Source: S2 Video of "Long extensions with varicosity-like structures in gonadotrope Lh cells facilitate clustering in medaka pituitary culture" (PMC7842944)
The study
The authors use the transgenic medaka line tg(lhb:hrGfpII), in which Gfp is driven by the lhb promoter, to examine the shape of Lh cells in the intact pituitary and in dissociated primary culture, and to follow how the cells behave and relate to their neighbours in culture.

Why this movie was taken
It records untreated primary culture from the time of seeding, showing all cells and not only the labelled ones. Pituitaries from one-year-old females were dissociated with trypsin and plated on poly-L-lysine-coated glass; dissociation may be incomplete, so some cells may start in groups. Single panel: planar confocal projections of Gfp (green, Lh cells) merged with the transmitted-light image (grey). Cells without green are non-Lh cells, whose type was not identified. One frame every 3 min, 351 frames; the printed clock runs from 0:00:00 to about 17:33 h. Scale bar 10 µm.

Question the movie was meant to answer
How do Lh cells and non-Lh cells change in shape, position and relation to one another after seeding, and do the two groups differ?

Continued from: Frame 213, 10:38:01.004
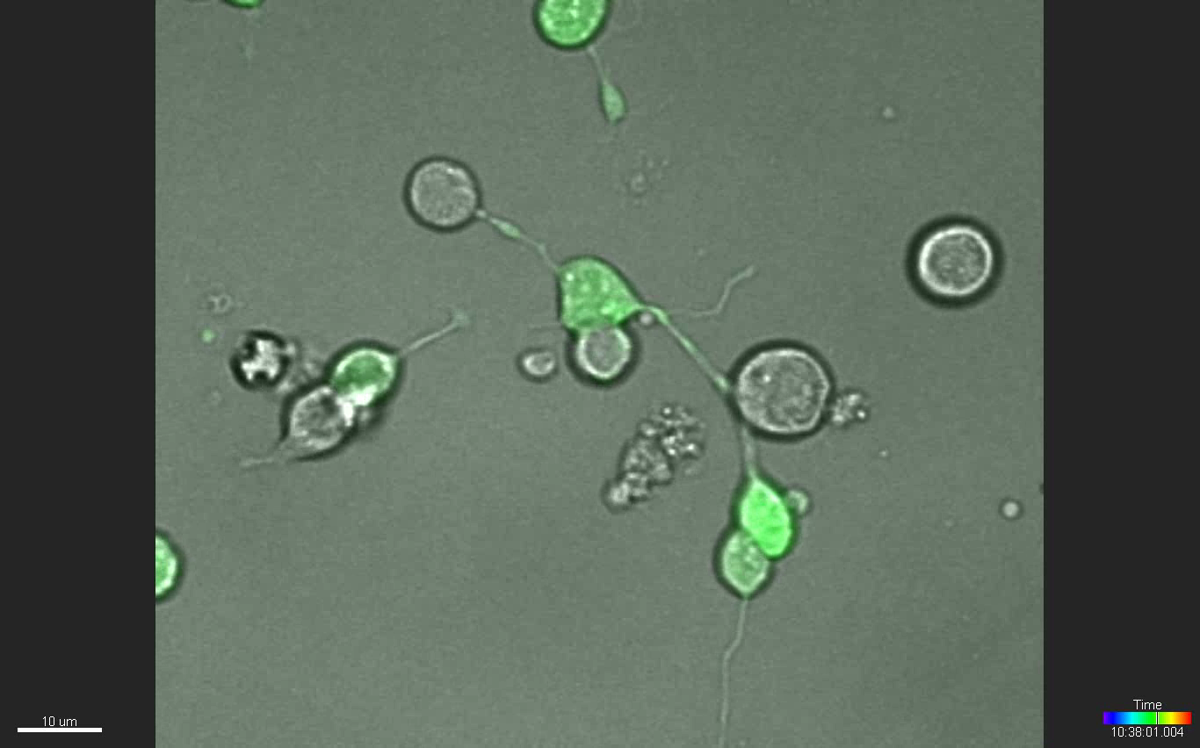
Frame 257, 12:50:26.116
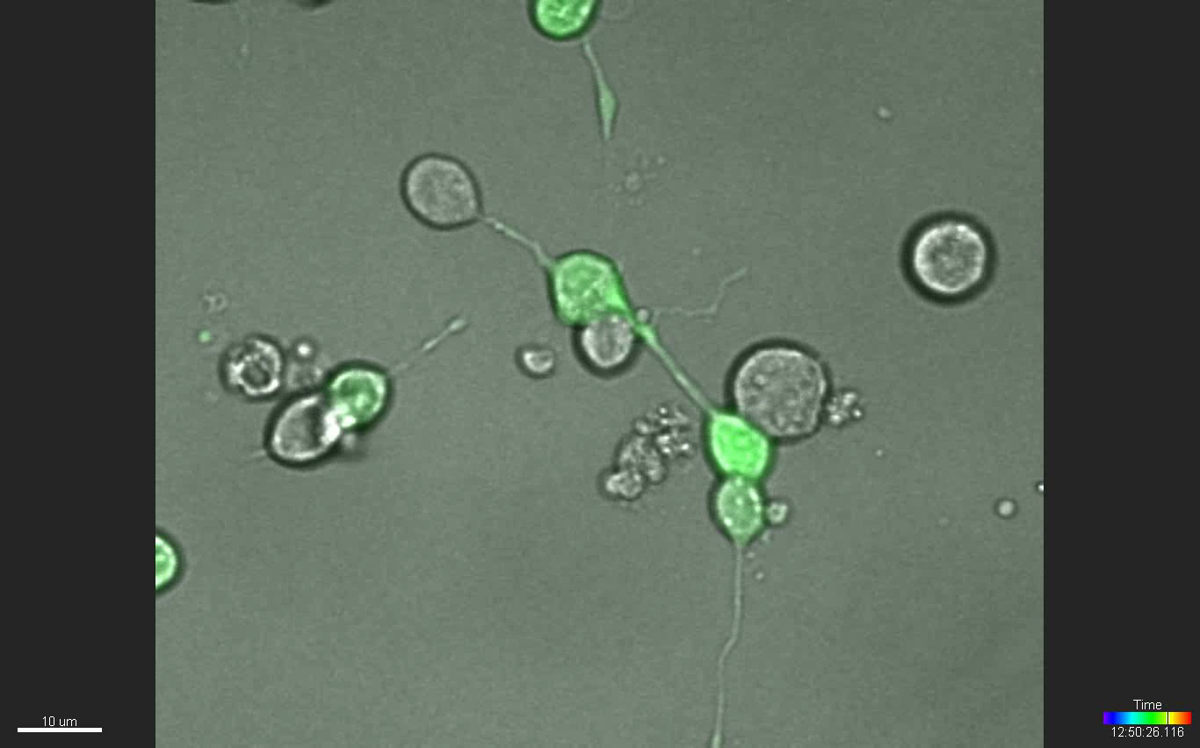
The link between the spindle-shaped and central Lh cells now shortens and straightens, drawing the spindle cell up against the large non-Lh cell. Its movement, about 8 µm overall, comes mainly between 11:23 and 12:05. The strand that had curved along the non-Lh surface becomes a straight cable directly between the two Lh cells, whose bodies end about 8 µm closer together. The part nearest the central cell hardly changes, so the spindle cell probably contracts its own foot. Its Lh partner follows, now in line behind it, and the trailing thread lengthens.

Other contacts prove brief or changeable. The cluster Lh cell extends a thread that touches the central Lh cell faintly at about 11:38, falls back, and connects again from about 11:59 to 12:11; by 12:14 it has let go, and by 12:20 it has withdrawn to a bulb. The thread to the central cell's first round non-Lh partner fades at its far end several times, at about 11:05 and 11:35, but is visible again from about 12:02. It ends firmly on the target by 12:50, when that cell tapers slightly toward it, perhaps under tension. The cluster non-Lh cell elongates, then becomes ovoid and withdraws most of its far-pole process. The isolated non-Lh cell remains round.

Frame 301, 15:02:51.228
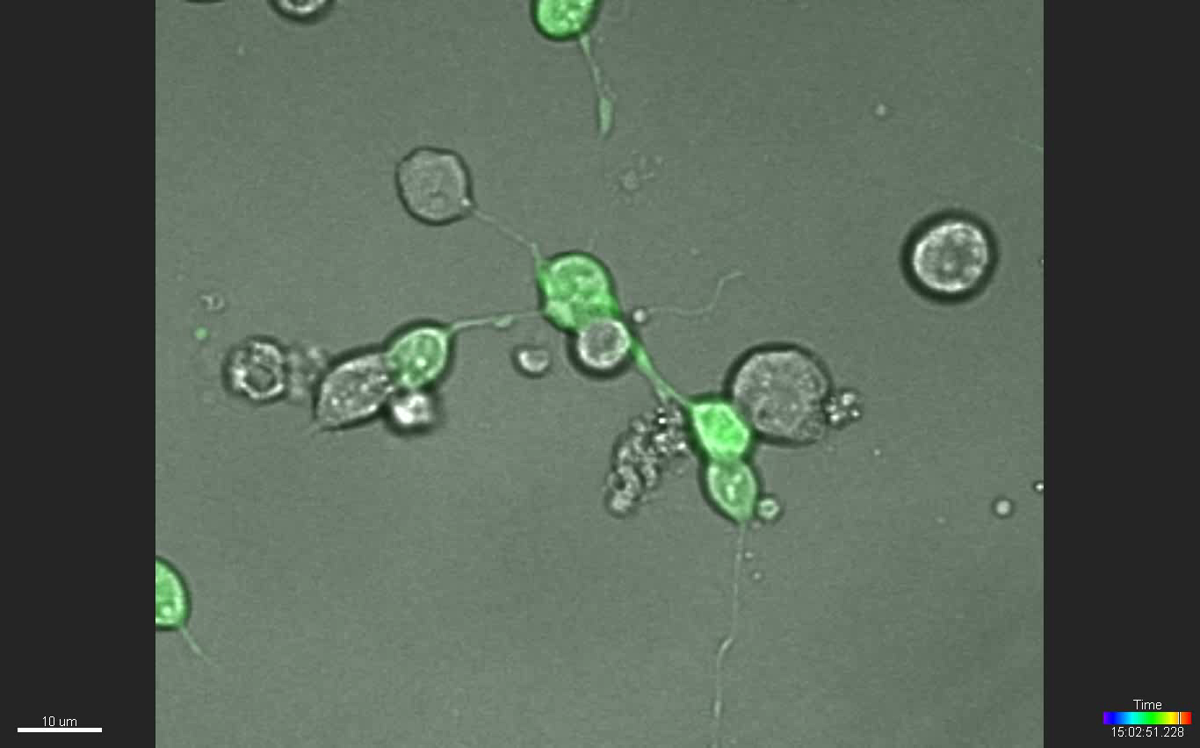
The Lh cells now extend their network to the cluster, and contact is followed by faster traction. The cluster Lh cell's bulb-tipped process renews its approach, and the central Lh cell shows a short spike toward it at 13:58. A faint thread nears or touches the central cell from about 14:17, is clearly continuous by 14:30 and has thickened by 14:41, so probing may come from both sides. The cluster Lh cell advances about 9 µm overall: roughly 4 µm in the first 84 min, then about 5 µm in the 45 min around and after connection. Its spindle-shaped non-Lh partner follows and elongates, suggesting that contraction of the process drags both, although active crawling by either cell is possible. The refractile junction resolves into a separate round body, supporting displacement of the small non-Lh cell.

The central Lh cell and the linked pair come only about 2 µm closer, while the pair slides past the large non-Lh cell. That non-Lh cell, round until now, becomes angular from about 14:00, with fine spikes at a margin away from the pair, probably the start of spreading. The thread to the first round non-Lh cell thins and fades, but is visible again by 15:02, when that cell looks more angular. A late-polarising Lh cell at the periphery grows a process within about 20 min, while the isolated non-Lh cell stays round.

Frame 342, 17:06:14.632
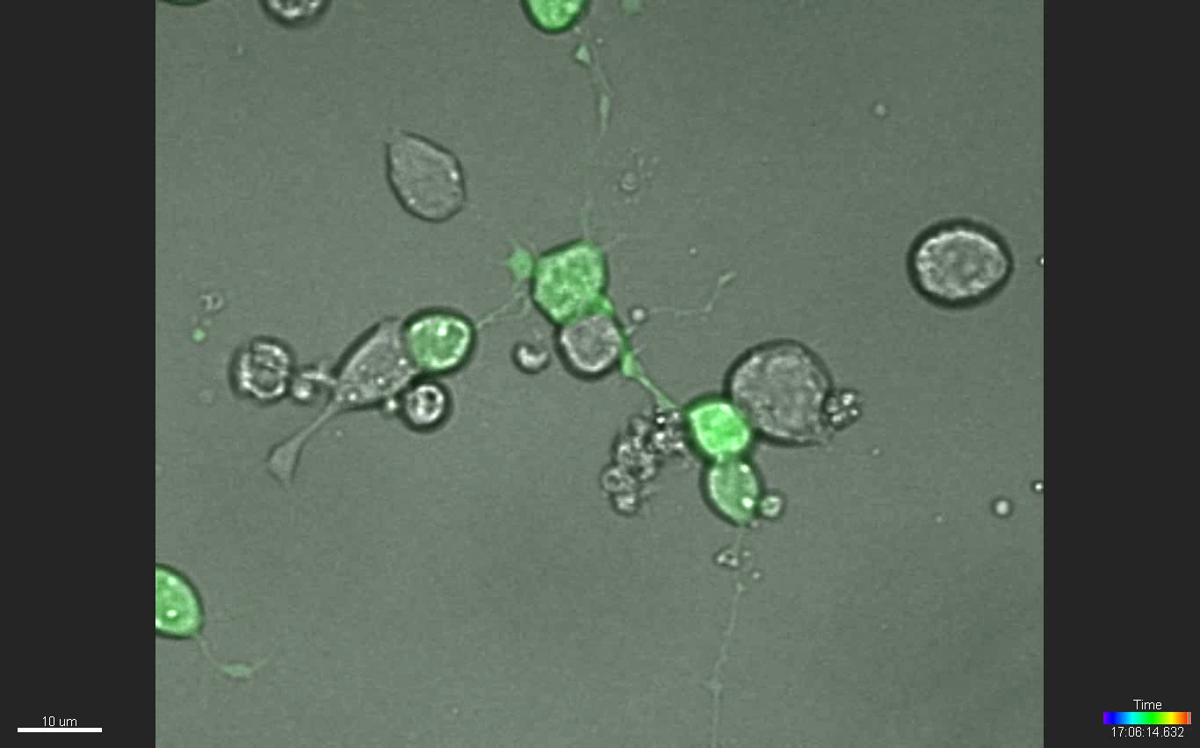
Non-Lh cells now show clear outgrowth of their own, which narrows the difference between the groups. The cluster's forward movement ends first: the Lh cell shifts about 3 µm more toward the central Lh cell by 15:17 and then holds its place. The cluster non-Lh cell sends out a far-pole process as this happens, obvious from about 15:24. By 17:06 it is roughly 11 µm long and ends in a wedge-shaped foot, so it is probably an adhesive, actin-rich anchor that could help resist the pull. The Lh partner later rounds up while its link to the central cell frays into finer strands, which suggests that traction has weakened or is balanced.

The central Lh cell loses its visible thread to the first round non-Lh cell by 15:45 and withdraws cytoplasm into a short, spiky Gfp-filled pad. The released target sprouts a spike on its opposite side and becomes lemon-shaped, so its spreading does not need that visible pull. From 16:24 the central cell instead grows faint threads toward another Lh cell, whose own process lies along the same path; contact is likely but unproven.

The large non-Lh cell keeps an angular, thin-rimmed margin, consistent with slow spreading. The pair's trailing thread thins beside vesicles, perhaps breaking down. The isolated non-Lh cell becomes slightly oval but grows no process.

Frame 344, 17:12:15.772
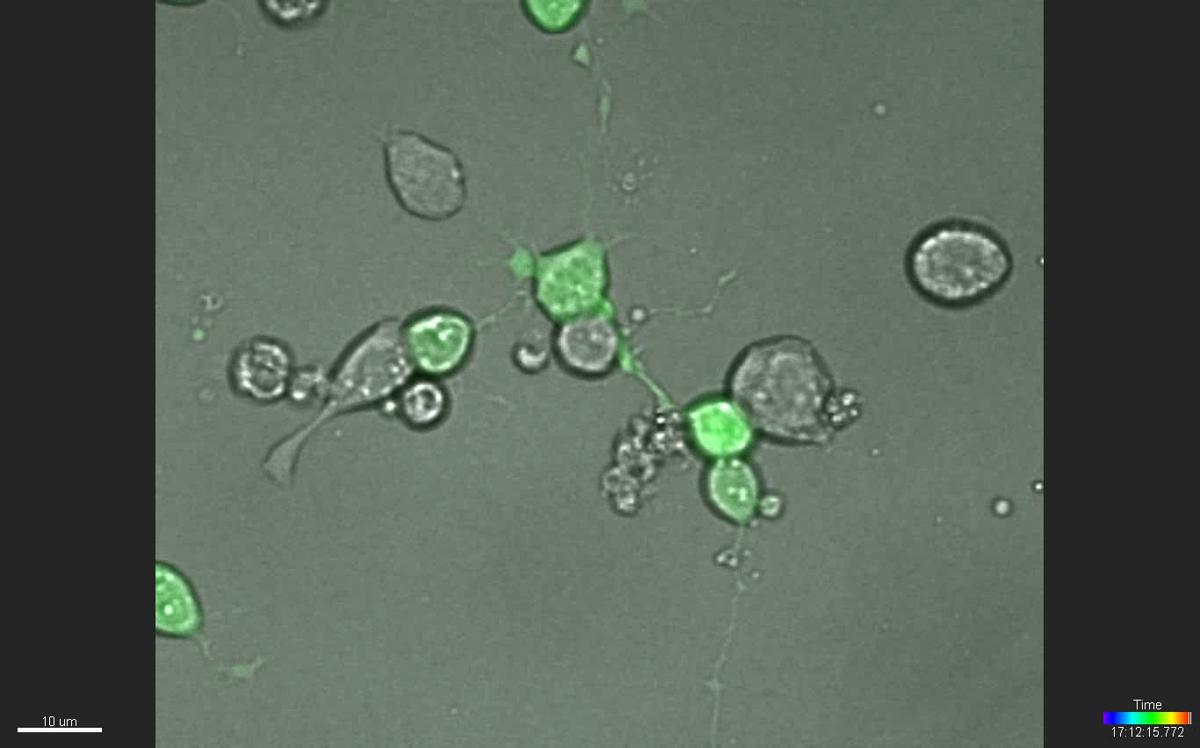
The network holds its overall arrangement over these 6 min: the linked Lh pair, the central Lh cell and the cluster keep their positions and main contacts. Traction therefore seems to be balanced by adhesion for now, and the link between the central and cluster Lh cells persists without measurable shortening.

Only the fine processes change. The cluster non-Lh cell keeps its far-pole process anchored, and the wedge-shaped foot alters only slightly, tapering more gradually into the stalk, probably through local actin remodelling. The late-polarising Lh cell at the periphery remodels the end of its process: the swollen part shifts toward the tip and sends out a prong. The stalk behind it fades at times, but it is clear again at 17:09, so small focus changes are a likelier cause than steady thinning. The central Lh cell still bears short spikes at its free corners, including faint threads toward the Lh cell above, so probing continues. The large non-Lh cell keeps its angular margin without measurable change, so any spreading is slow on this scale. The isolated non-Lh cell remains slightly oval without a process.

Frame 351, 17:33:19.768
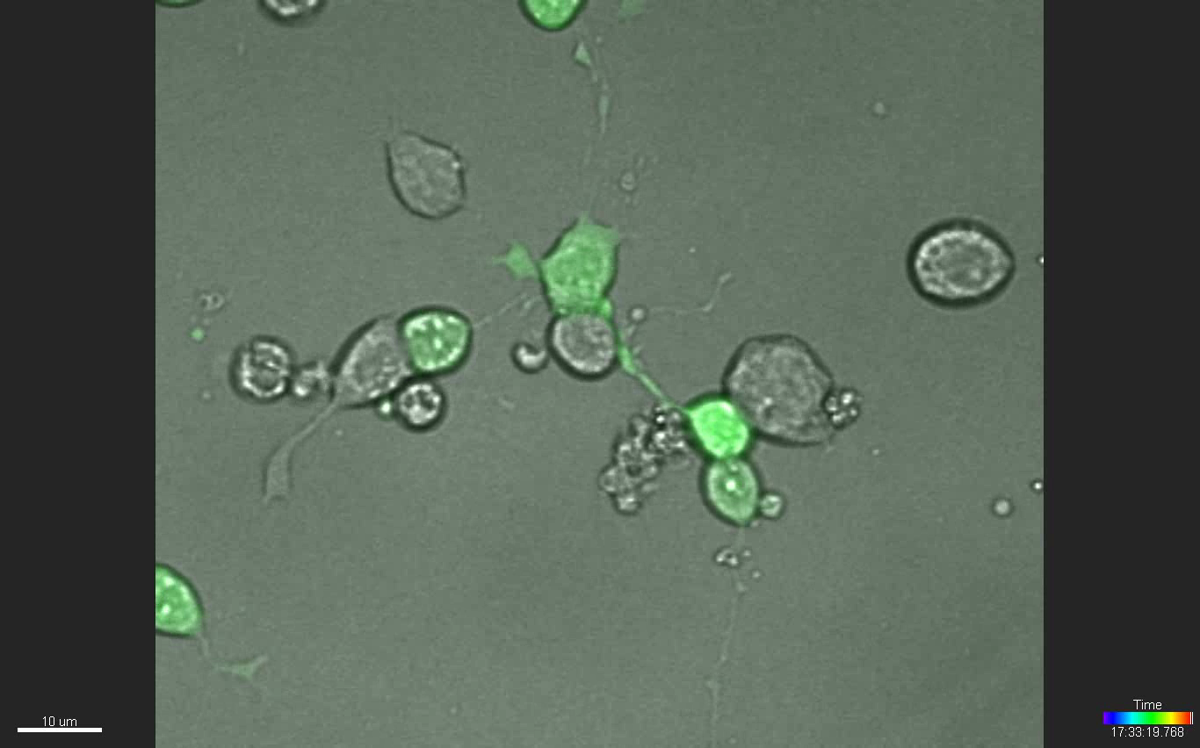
The central Lh cell now spreads toward the Lh cell above it, turning a side that had carried only fine spikes and faint threads into a broad leading edge. Its Gfp-filled cytoplasm begins to bulge along the thread by 17:21 and has advanced about 2.5 µm by 17:27, after which it holds with a widened front. The opposite side stays against the round non-Lh partner, so the cell stretches rather than moves. This suggests branched actin pushing out a lamella between threads, perhaps helped by tension if the thread is attached; contact with the upper Lh cell remains unproven. The side pad also sharpens into an outward spike.

The cluster non-Lh cell rounds its body while its far-pole process lengthens. The end of the foot moves outward by about 3 µm, mostly after 17:27, as the stalk thins and the foot narrows. Material is therefore probably drawn out into a growing tip rather than drained back, so this non-Lh cell is still extending.

The linked pair holds position and the isolated non-Lh cell remains process-free. In this field, Lh cells therefore extend and connect earlier and more extensively, whereas non-Lh cells are mixed: most stay compact, but at least one grows long processes.

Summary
Lh gonadotropes freed from the medaka pituitary rebuild contacts through a repeated cycle of probing, adhesion and shortening. The movie does not show the mechanism; actin-driven outgrowth and actomyosin contraction are the likely motors. At seeding, nearly all cells are round and only one Lh cell has clear processes. By about 1:00, the central Lh cell has grown a 12 µm process. By 3:45, other Lh processes hold non-Lh cells, and Lh cells begin linking to each other from about 4:07. Around 6:40–7:00, the spindle-shaped and central Lh cells join processes across the large non-Lh cell. Between about 8:00 and 10:38, processes shorten and several partners meet body to body; the central Lh cell also wraps one round non-Lh cell. By 12:05, the shortening link has drawn the spindle-shaped Lh cell up against the large non-Lh cell. By 14:30, a thread links the cluster Lh cell to the central one, and the cluster advances until about 15:17. Not every contact lasts: the cluster thread first holds for only minutes around 12:00, and the thread to the first round non-Lh partner fades, returns and is lost by 15:45. From 15:24, one non-Lh cell grows a long process. By 17:33, a small mixed network has formed, and it is still changing.

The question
The movie answers partly. Lh cells polarise first, extend more and longer processes, and make most visible connections with both Lh and non-Lh cells (3:45, 9:43, 15:02). Their bodies then move several micrometres toward partners. Non-Lh cells mostly stay round for hours and are often contacted or pulled; the isolated one grows no process over 17 h. The difference is one of timing and degree, because the cluster non-Lh cell bears a fine process before any Lh contact and later a footed one, the large one becomes angular from about 14:00, and the released round cell becomes lemon-shaped (17:33). The field holds few cells, non-Lh types are unidentified, and unlabelled fine processes are harder to see than Gfp-filled ones, so the group difference needs counts from more cultures.

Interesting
1. Non-Lh cells that change shape most have been touched by Lh cells, while the untouched one barely changes. Contact might promote spreading through tension or local signals. Confidence is low: the cluster cell's first process, about 0:48, came before Lh contact at 3:00, numbers are small, cell types may differ, and some contacted cells stay round. Cells could be plated sparsely with or without Lh cells, or given Lh-conditioned medium.

2. Lh cells seem to reel partners, or themselves, along attached processes, since these straighten and shorten as bodies approach. This could rebuild clusters resembling those in the gland. Confidence is moderate for tension, lower for its source, because crawling also fits. Laser-cutting a process should cause recoil, and blebbistatin should block approach if myosin drives it.

3. Thin, Gfp-poor threads stay attached for hours: the central cell's early process is still traceable at 17:33, and vesicles lie beside the pair's trailing thread. These may be retraction fibres shedding migrasome-like vesicles. Confidence is low, as the vesicles could be debris. Membrane dye, tetraspanin-4 labelling and electron microscopy would test this.

